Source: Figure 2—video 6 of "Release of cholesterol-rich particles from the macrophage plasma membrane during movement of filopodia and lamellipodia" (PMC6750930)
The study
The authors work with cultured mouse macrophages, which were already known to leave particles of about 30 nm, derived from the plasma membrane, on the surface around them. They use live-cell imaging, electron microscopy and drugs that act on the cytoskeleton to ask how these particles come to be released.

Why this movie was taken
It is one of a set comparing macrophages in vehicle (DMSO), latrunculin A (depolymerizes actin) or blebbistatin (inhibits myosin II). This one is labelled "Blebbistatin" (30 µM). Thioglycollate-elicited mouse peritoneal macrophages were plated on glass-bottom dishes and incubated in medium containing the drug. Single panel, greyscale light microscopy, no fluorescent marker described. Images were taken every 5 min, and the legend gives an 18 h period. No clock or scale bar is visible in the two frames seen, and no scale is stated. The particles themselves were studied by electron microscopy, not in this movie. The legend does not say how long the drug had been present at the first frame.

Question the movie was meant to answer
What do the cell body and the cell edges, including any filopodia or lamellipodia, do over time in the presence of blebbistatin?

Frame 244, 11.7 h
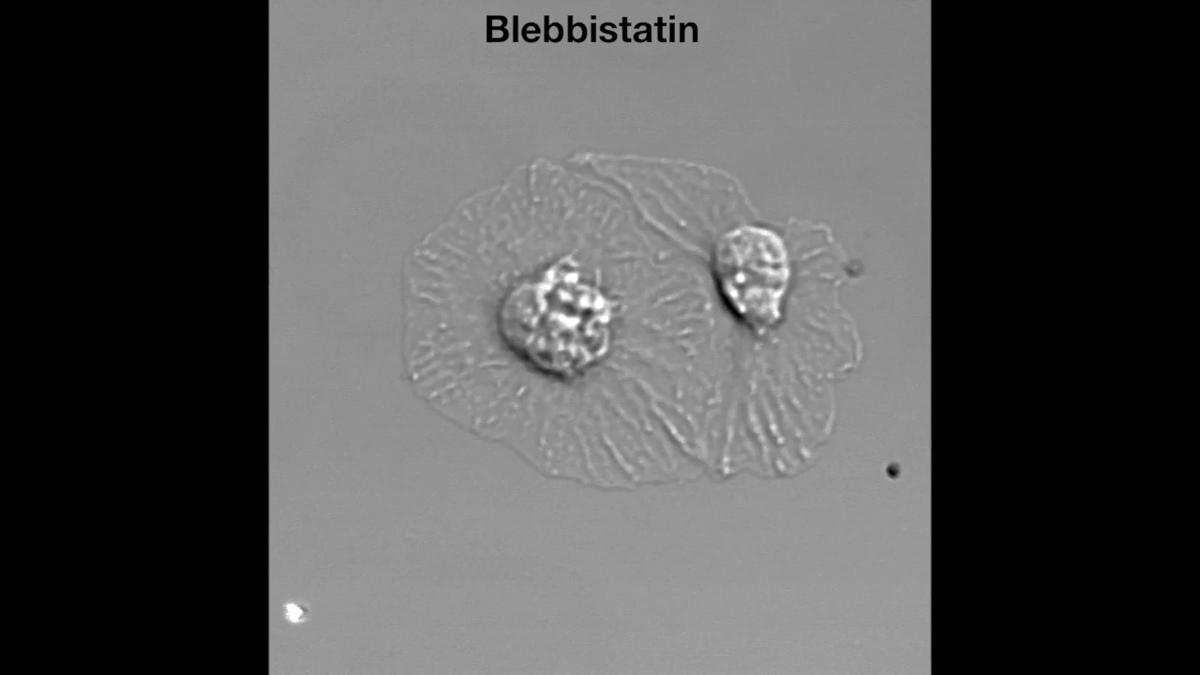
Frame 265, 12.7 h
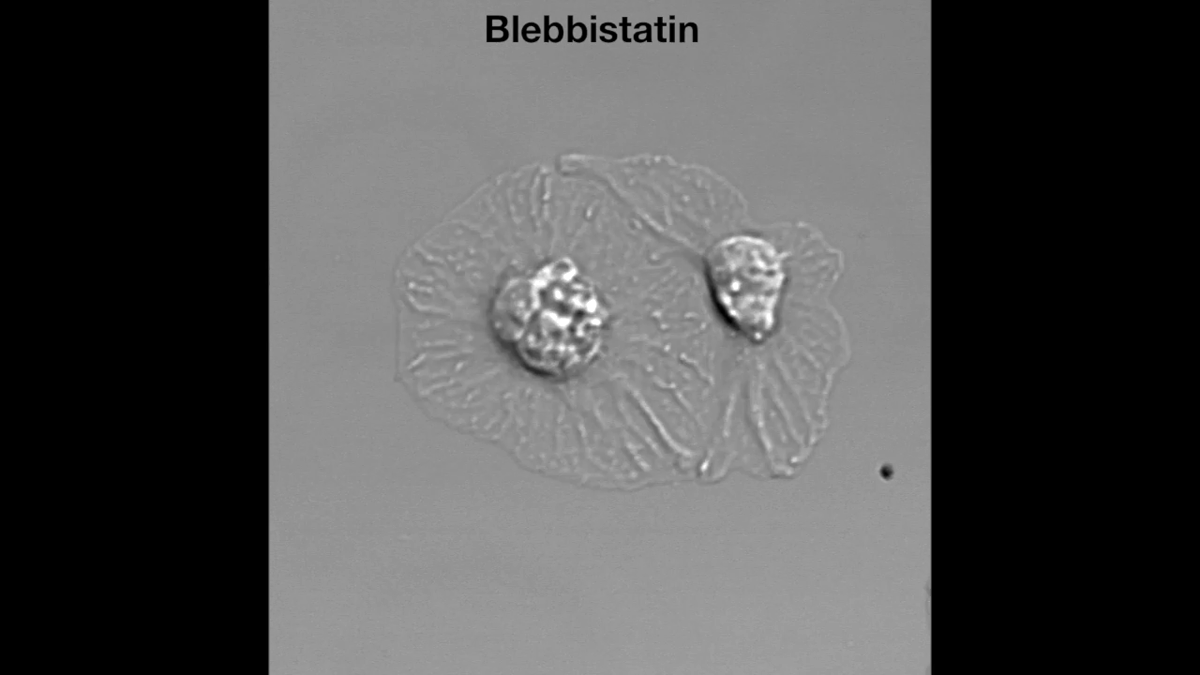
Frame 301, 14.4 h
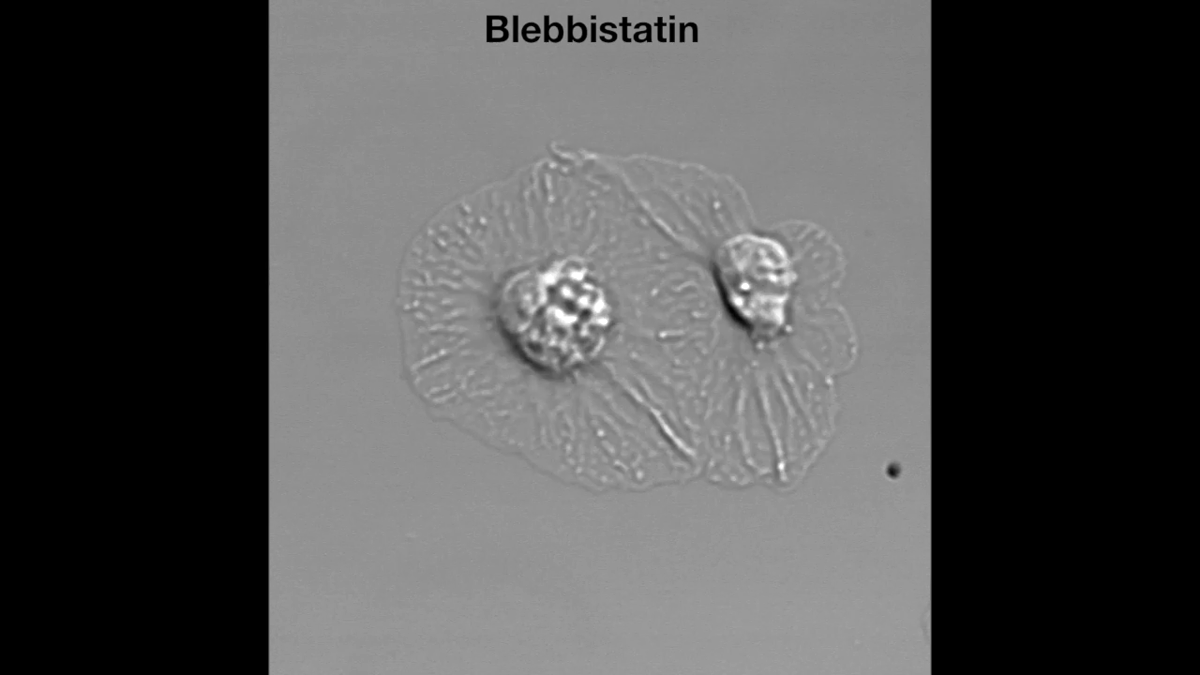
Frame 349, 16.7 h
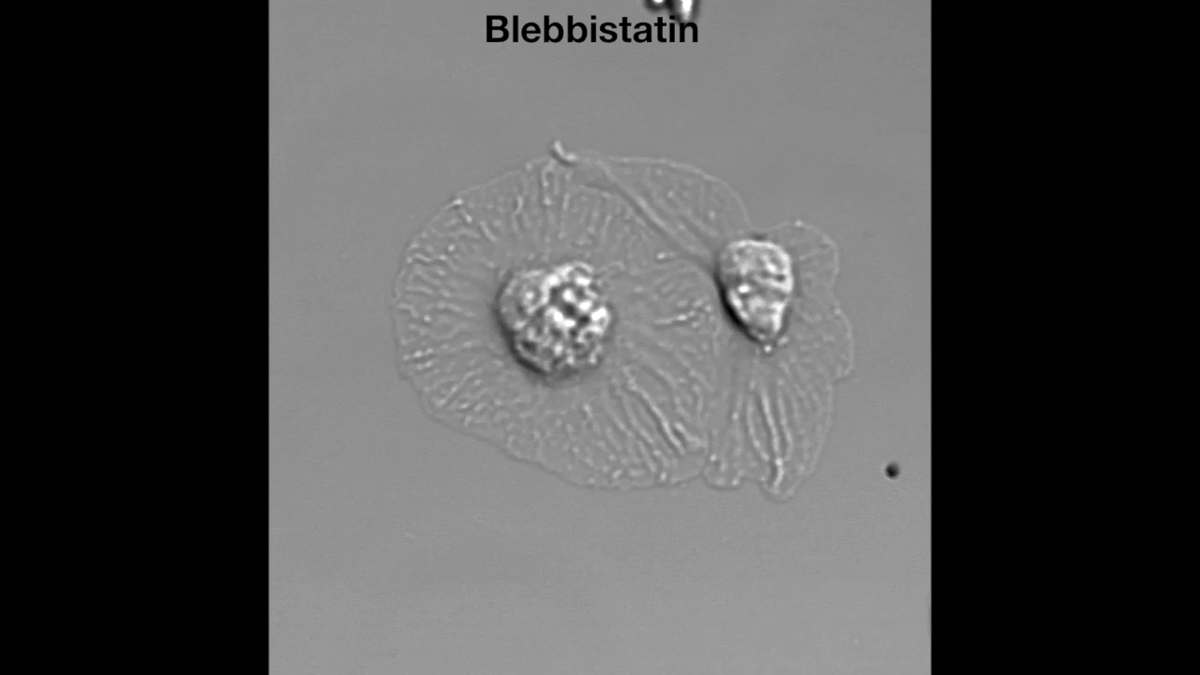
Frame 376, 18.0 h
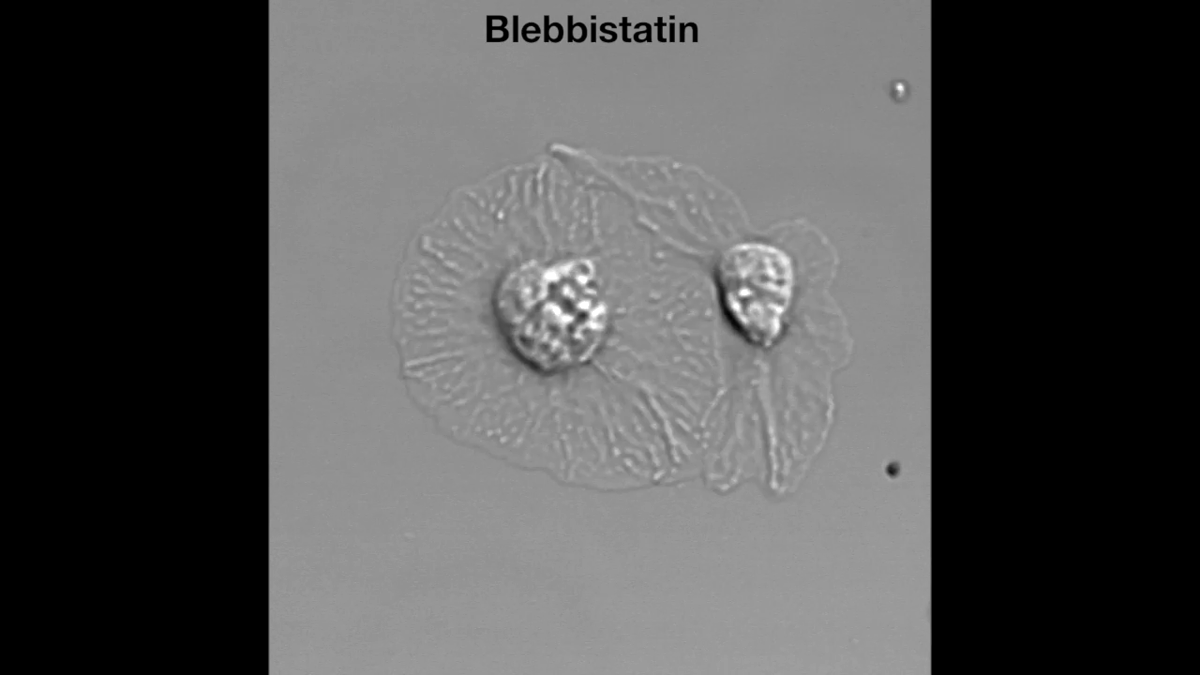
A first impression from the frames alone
The larger cell's body contents appear to turn slowly within a stationary lamella. Seen: until about 11 h the smooth domain lies on the side away from the neighbour, level with or just below the body's middle, and the rim bump sits at or slightly to the far side of the top. By 13 to 18 h the smooth domain lies higher and the bump has moved toward the neighbour. Both shifts have the same sense (clockwise as viewed), roughly a few tens of degrees by eye, while the outer lamella does not turn. The granular mass also changes from an H-shaped ridge pattern to a cluster of rounded dimples around 13 h. The earlier notes describe this body as essentially still. Inference: the nucleus and centrosome-organelle mass may be turned by dynein and microtubules, or by asymmetric actin flow, when myosin II no longer holds the nucleus firmly. Nuclear rotation is known in other cell types. Separate reshaping of the bump and nucleus, or a focus shift, could mimic it.

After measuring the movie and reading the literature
Macrophage body turns inside a still skirt
In one spread macrophage treated with the myosin II inhibitor blebbistatin, the nucleus and surrounding organelles slowly turned together by about 36 degrees while the thin outer skirt of the cell hardly turned; two other treated cells showed less certain turns.

The movie cannot say why the cell body turns: there is no marker, no second inhibitor and no comparable untreated cell. What it does show clearly, in 1 of 3 blebbistatin cells, is the turning itself.

A macrophage in blebbistatin spreads into a broad, thin skirt around a thick body holding the nucleus and organelles. The movie has 126 distinct images, each shown three times. Over the first 60, the larger cell's body wobbles with little net turn. It then turns clockwise on screen by about 36 degrees. Fifty-seven of 64 tracked points pass a forward-backward test and share nearly one angle, on the smooth nuclear side as well as in the granules; size is unchanged and misfit is 2.3 pixels. Matching image 60 directly to image 125 gives 35 degrees with correlation 0.88. The outer sheet turns only about 4 degrees, although a ring just outside the body turns with it, and a debris speck stays put. The turn begins around frame 190-210, earlier than reported. The H-to-dimple change is mostly the same pattern seen after turning (inference). One measurement disagrees: the segmented smooth domain shifts only about 10 degrees, probably because its mask follows outline and shading.

The other two cells are weaker. In video 5 the smooth domain moves from lower right to lower left and registration gives about 70 degrees, but only 3 of 48 points track reliably. The neighbour turns about 30 degrees early, yet a direct match disagrees in its first interval. All three are net clockwise by chained registration; that is not enough to claim handedness, and the display may be mirrored.

Control cells also give apparent turns of both signs, including counterclockwise sums in both DMSO cells measured and +181 degrees in one latrunculin cell. They elongate or churn and do not fit rigid motion, so they neither support nor exclude a drug effect. Weak anchoring with a dynein or actin torque is reasonable but untested.

The passages searched in the paper do not mention rotation; Figure 2 shows fixed cells and the reporting form is silent. The nearest published case opened is the Caco-2 cell, whose nucleus and cytoplasm rotate at about 50 degrees per hour and mostly stop in blebbistatin. Here the rate is about 4 degrees per hour if the movie spans 18 h, or 7 if images are 5 min apart. What remains new is a macrophage body turning under this drug. A DNA and centrosome label, a check of myosin activity, and nocodazole or formin inhibition would decide the mechanism.

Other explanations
1. Separate reshaping of nucleus and bump (0.05). For: body outline changes a little; segmented smooth domain moves less. Against: landmarks share one angle with scale 1.
2. Focus, stage or camera rotation (0.02). For: small jitter. Against: debris speck fixed, outer lamella turns only 4 deg, duplicates removed.
3. DIC-like shading bias (0.02). For: directional relief changes appearance. Against: fixed shading should reduce an apparent turn (inference); point tracks and direct match agree. The synthetic test rotated the shading too, so it does not test this rival.
4. Ordinary turning present without the drug (0.4 as a rival to drug causation). For: nuclear rotation is known elsewhere; 2 of 2 measured DMSO bodies give apparent turns, counterclockwise (-52 and -100 deg). Against: those cells elongate and do not fit rigid motion (residual 0.7-0.8 of the radius), so the comparison decides nothing.
5. Residual or recovered myosin II activity (0.25). For: Caco-2 rotation needs myosin II; blebbistatin is sensitive to blue light (abstract). Against: cells stay broadly spread. Not tested.
6. Common handedness (0.2). For: 3 of 3 blebbistatin cells net clockwise by chained registration. Against: 25% two-sided chance; one of the three reverses sign in the direct-match sum (-10 deg); mirror orientation unknown.

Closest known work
PMC12387757 (eLife 2025; opened, passages read): singly isolated Caco-2 cells by DIC; nucleus and cytoplasm rotate clockwise seen from above at about 50 deg/h, slower on poly-L-lysine or uncoated glass. SAME: circular spread cell, nucleus and cytoplasm turning together. DIFFERENT: epithelial line; roughly 8-13 times faster; latrunculin A stops it, nocodazole does not, and blebbistatin (1 uM) mostly suppresses it, whereas here a macrophage turns in 30 uM blebbistatin. LEFT AS NEW: the cell type and the condition, in one well-supported cell. That paper cites nuclear rotation in fibroblasts (Tee 2015, counterclockwise) and zebrafish melanophores (Yamanaka and Kondo 2015); not opened. PMC6432717 (listing only): chiral actin swirling in fibroblasts on islands; not opened. Dynein-driven (Levy and Holzbaur) and actomyosin-driven (Kumar) nuclear rotation are recalled from memory; searches 28 and 30 did not return them. Macrophage searches returned no report of this in macrophages, which is weak evidence of absence.

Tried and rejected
Focal, stage and duplicated-frame artefacts: rejected. Automatic angle of the smooth domain: noisy; agrees in sense for video 5 (100 to 143 deg, less than registration) and is weak for the larger cell (116 to 125 deg late; texture centroid about -55 to -51 deg). Dense tracking of video 5 gave 107 deg forward and 69 deg back, 3 of 48 points passing, so it is not used. Direct match of the neighbour contradicts the chain in its first interval. Latrunculin cells: chained +22 and -38 deg, 10-image sums 0, -49, -41 and +181 deg at correlations 0.515-0.66; signs mixed, and dense tracking did not finish. DMSO cells: chained -57 deg for one, sums -52 and -100 deg, non-rigid. Thus a summed angle alone does not separate drug from control; only the rigid fit of the larger cell stands out. Tangential shift at 95-115 px (-21 deg) had correlation 0.24 and is not used. One multi-cell run returned nothing.

